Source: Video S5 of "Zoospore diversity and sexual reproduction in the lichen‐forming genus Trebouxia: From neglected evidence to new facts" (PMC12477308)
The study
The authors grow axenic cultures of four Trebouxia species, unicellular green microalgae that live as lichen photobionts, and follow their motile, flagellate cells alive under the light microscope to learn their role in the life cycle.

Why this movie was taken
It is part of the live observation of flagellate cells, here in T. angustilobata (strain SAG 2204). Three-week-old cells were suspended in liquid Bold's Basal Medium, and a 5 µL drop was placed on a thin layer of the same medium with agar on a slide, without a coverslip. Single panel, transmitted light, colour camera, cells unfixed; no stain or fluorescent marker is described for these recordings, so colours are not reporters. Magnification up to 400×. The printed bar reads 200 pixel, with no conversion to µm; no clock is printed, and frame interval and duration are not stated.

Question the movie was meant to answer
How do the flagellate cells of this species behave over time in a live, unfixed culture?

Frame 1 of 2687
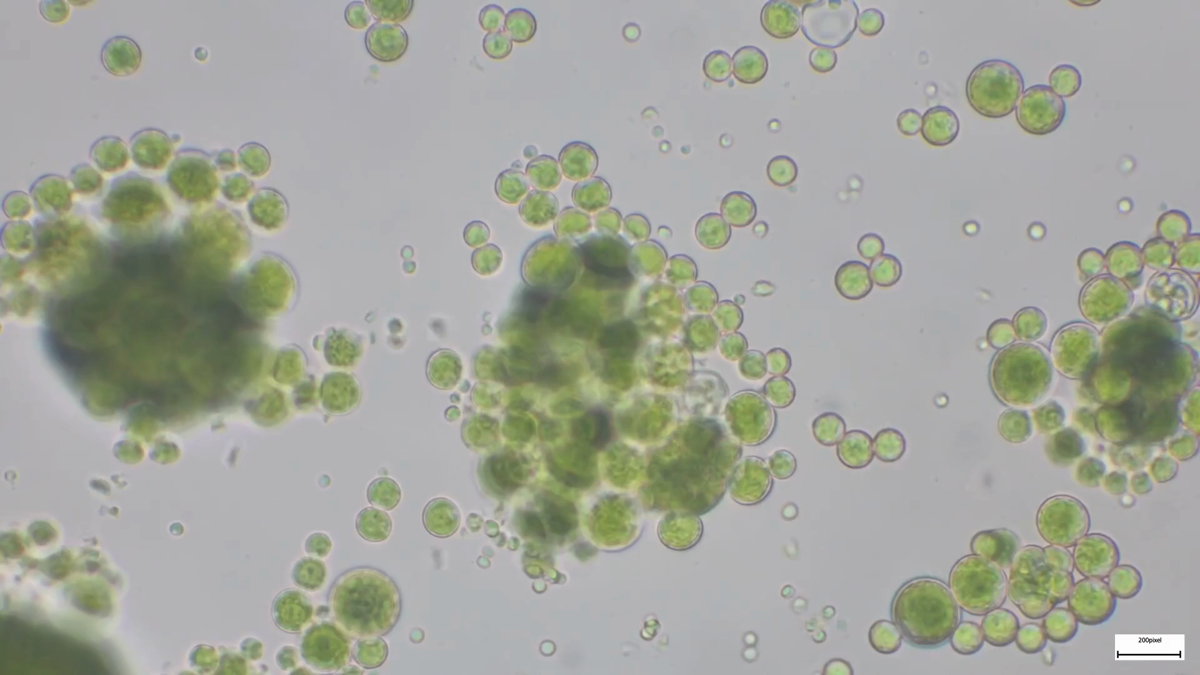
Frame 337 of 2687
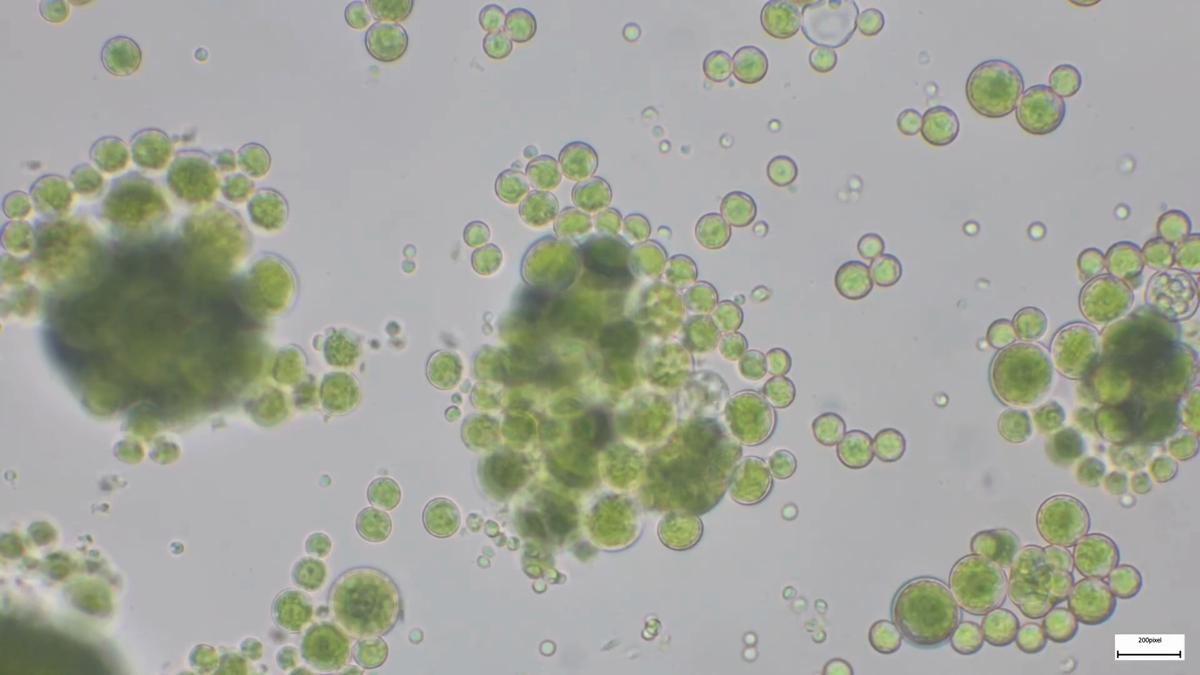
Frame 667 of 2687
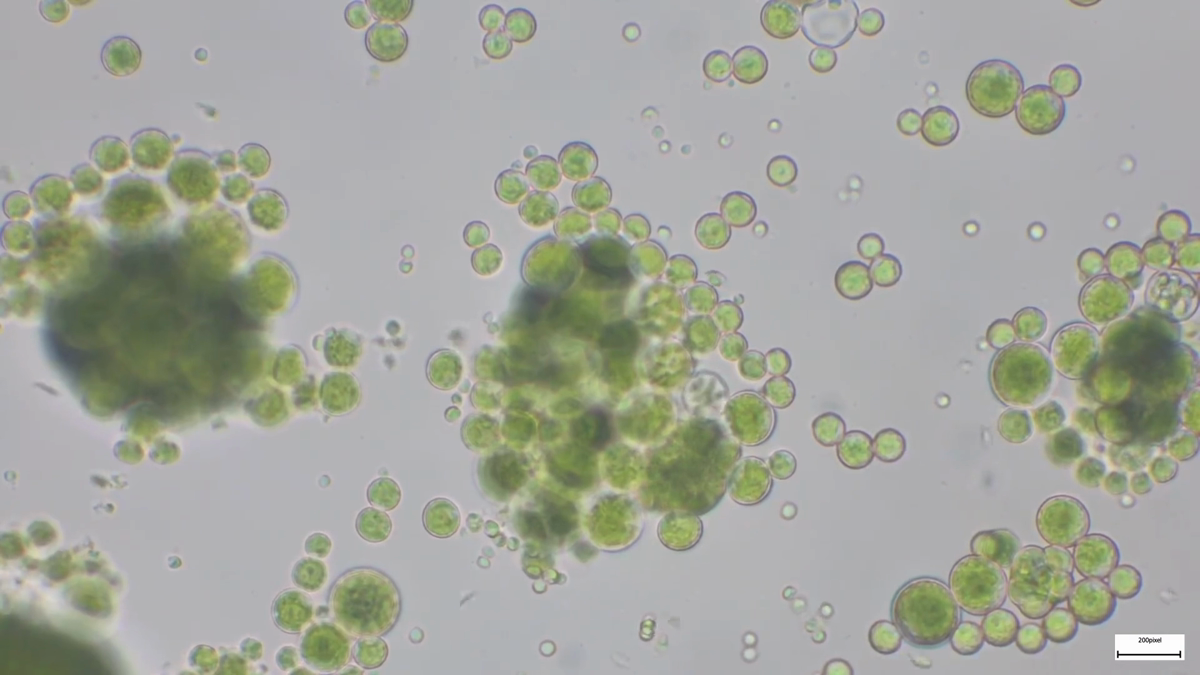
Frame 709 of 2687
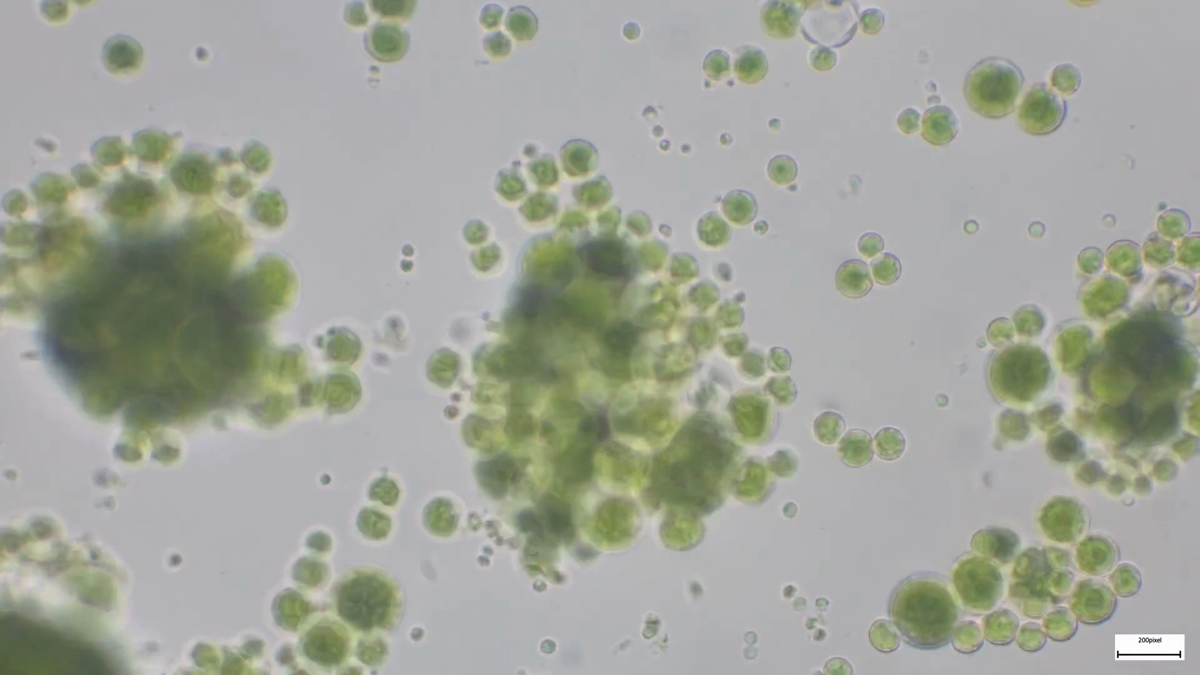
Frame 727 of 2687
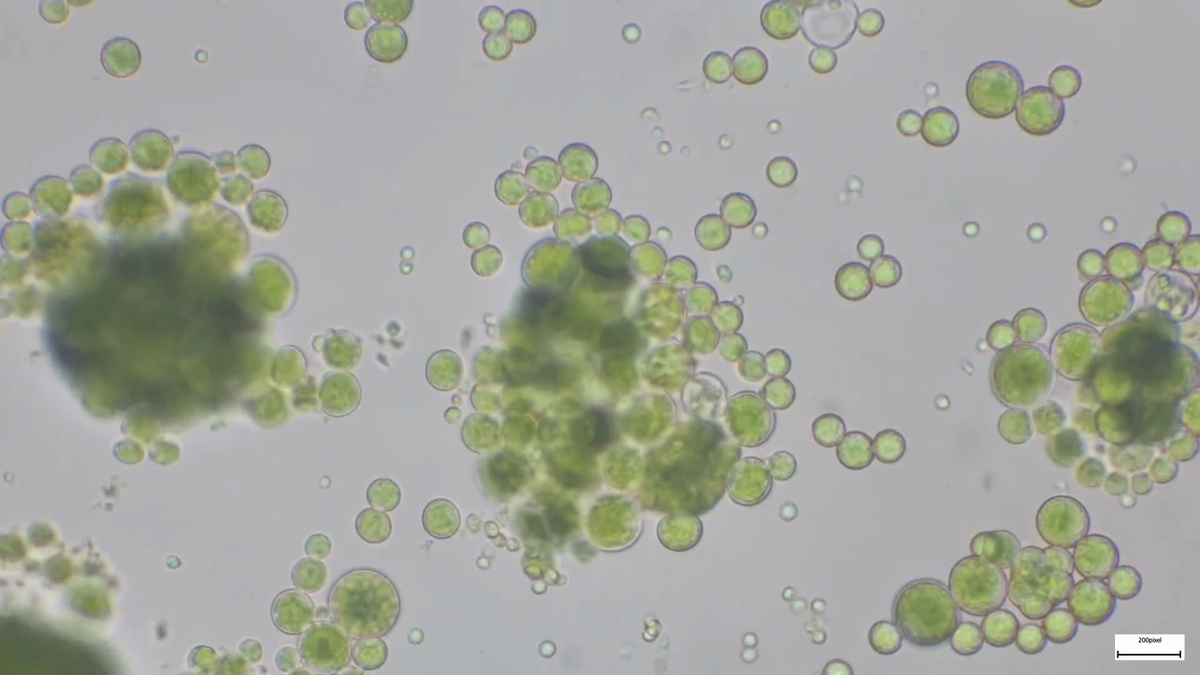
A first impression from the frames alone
Two-tipped, two-part body loses its tips and becomes one lasting sphere, probably late plasmogamy. The notes follow one body with a dark spindle along a green lobe and tips drawn out in opposite directions. It rounds up at about 1090–1140, loses its last corners by about 1440 and stays a single sphere to the end. Wall-less gametes that have merged would be expected to round up and remain one cell. First contact, flagella and nuclei are not seen, so a single large flagellate cell settling is the main alternative. Sexual fusion caught live in a lichen photobiont would bear directly on the role of these cells.

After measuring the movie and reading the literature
Filmed algal cell fusion already reported by authors
One pointed, two-part swimming body of a lichen alga slowly becomes one round cell; it is probably the gamete fusion that the authors published this video to show, though the joining itself and the two nuclei cannot be seen.

Trebouxia, the green alga inside many lichens, releases small swimming cells, and whether some are gametes was long disputed. The first reader picked out one free body beside the central clump and proposed two gametes finishing their fusion.

What cannot be tested comes first. Flagella, nuclei and first contact are not visible: the parts are already joined in frame 1. The final sphere is no larger than small settled neighbours, 19-20 px against 17-22 px, and a score for two lobes did not separate the body from all seven settled cells. The zoospore movie S1 ends before its cells round, so there is no control for one swimmer settling.

The body itself is real and can be followed from the first frame to the last. Early on it is lemon-shaped, with a point at each end and a dark curved spindle along a green lobe, clearest at frames 541-631 and 901-1081. Its aspect ratio falls from about 1.25 before frame 1090 to about 1.1 after 1600.

The timing needs correction. The rounding at 1096-1141 is best read as the body turning end-on, since by 1276-1400 it is elongated again, with corners and two lobes. A focus change near 1250 also inflates its outline. Corners remain near 1441-1501, and it is lastingly round only from about 1600.

Fusion is still the best reading, at about 80%. In S6 one body with opposite tips and two lobes also shortens and rounds, and in S7 one body with two tails on the same side does likewise. That is two of four further movies, one body in each; S8 was too crowded to judge. A single large swimmer settling is not excluded.

The paper settles the novelty question. It states that Video S5, this file, shows plasmogamy in T. angustilobata that started at the posterior ends with flagella in opposite directions, and gives loss of the elongated shape as the normal course. Fig. 6 follows the S7 zygote and Fig. 7 shows fusing cells by electron microscopy; the graphical abstract only sketches the cycle. No arrow marks the S5 cell, so matching it to the authors' event is an inference; no other clear candidate was found.

Two green lobes in the rounded cells of S5 and S6 contrast with the single chloroplast reported for S7, but the checks above make this a weak lead. The finding is an independent reading of what the authors filmed and published.

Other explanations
1) One large flagellate cell settling and rounding (about 14%). For: zoospores lose their elongated shape on settling; final size matches settled cells; a single round cell can look bilobed; the lobe score does not separate the body. Against: tips at opposite ends plus a separate dark part; short axis about 18 px against a swimmer median of 9.8 px; same course in S6. Not excluded, since no single zoospore was followed to rounding.
2) Two cells adhering, or siblings that failed to separate (about 5%). For: first contact not seen. Against: never comes apart in 2686 frames and ends as one outline.
3) Tumbling and focus alone (about 1%). For: the 1096-1250 round phase reverses and focus shifts near 1250. Against: tips do not return after about 1600 at several focus settings.

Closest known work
Nearest: PMC12477308, the source paper (opened). Same: it reports this event class and names this video. Differs: no time course for the S5 cell and no remark on its lobes. Left as new: only a corrected timing for one cell, which is descriptive detail.
PMC12835649 (opened at selected passages): protocol paper that refers back to Videos S1-S8; no new fusion result in the passages read.
Waren 1920, Jaag 1929, Ahmadjian 1960 and Gazquez 2024 are known here only through the source paper; not opened.

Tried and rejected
A radial-edge outline failed because the bright interior matched background; not used. A first S6 segmentation picked up neighbours; not used. A second is noisy and used only for the trend in length. Size test for two cells versus one: inconclusive. Lobe score against seven settled cells: did not discriminate. Search for another fusing pair at six slow-moving spots: none clear. The first S6 crop was the wrong place.

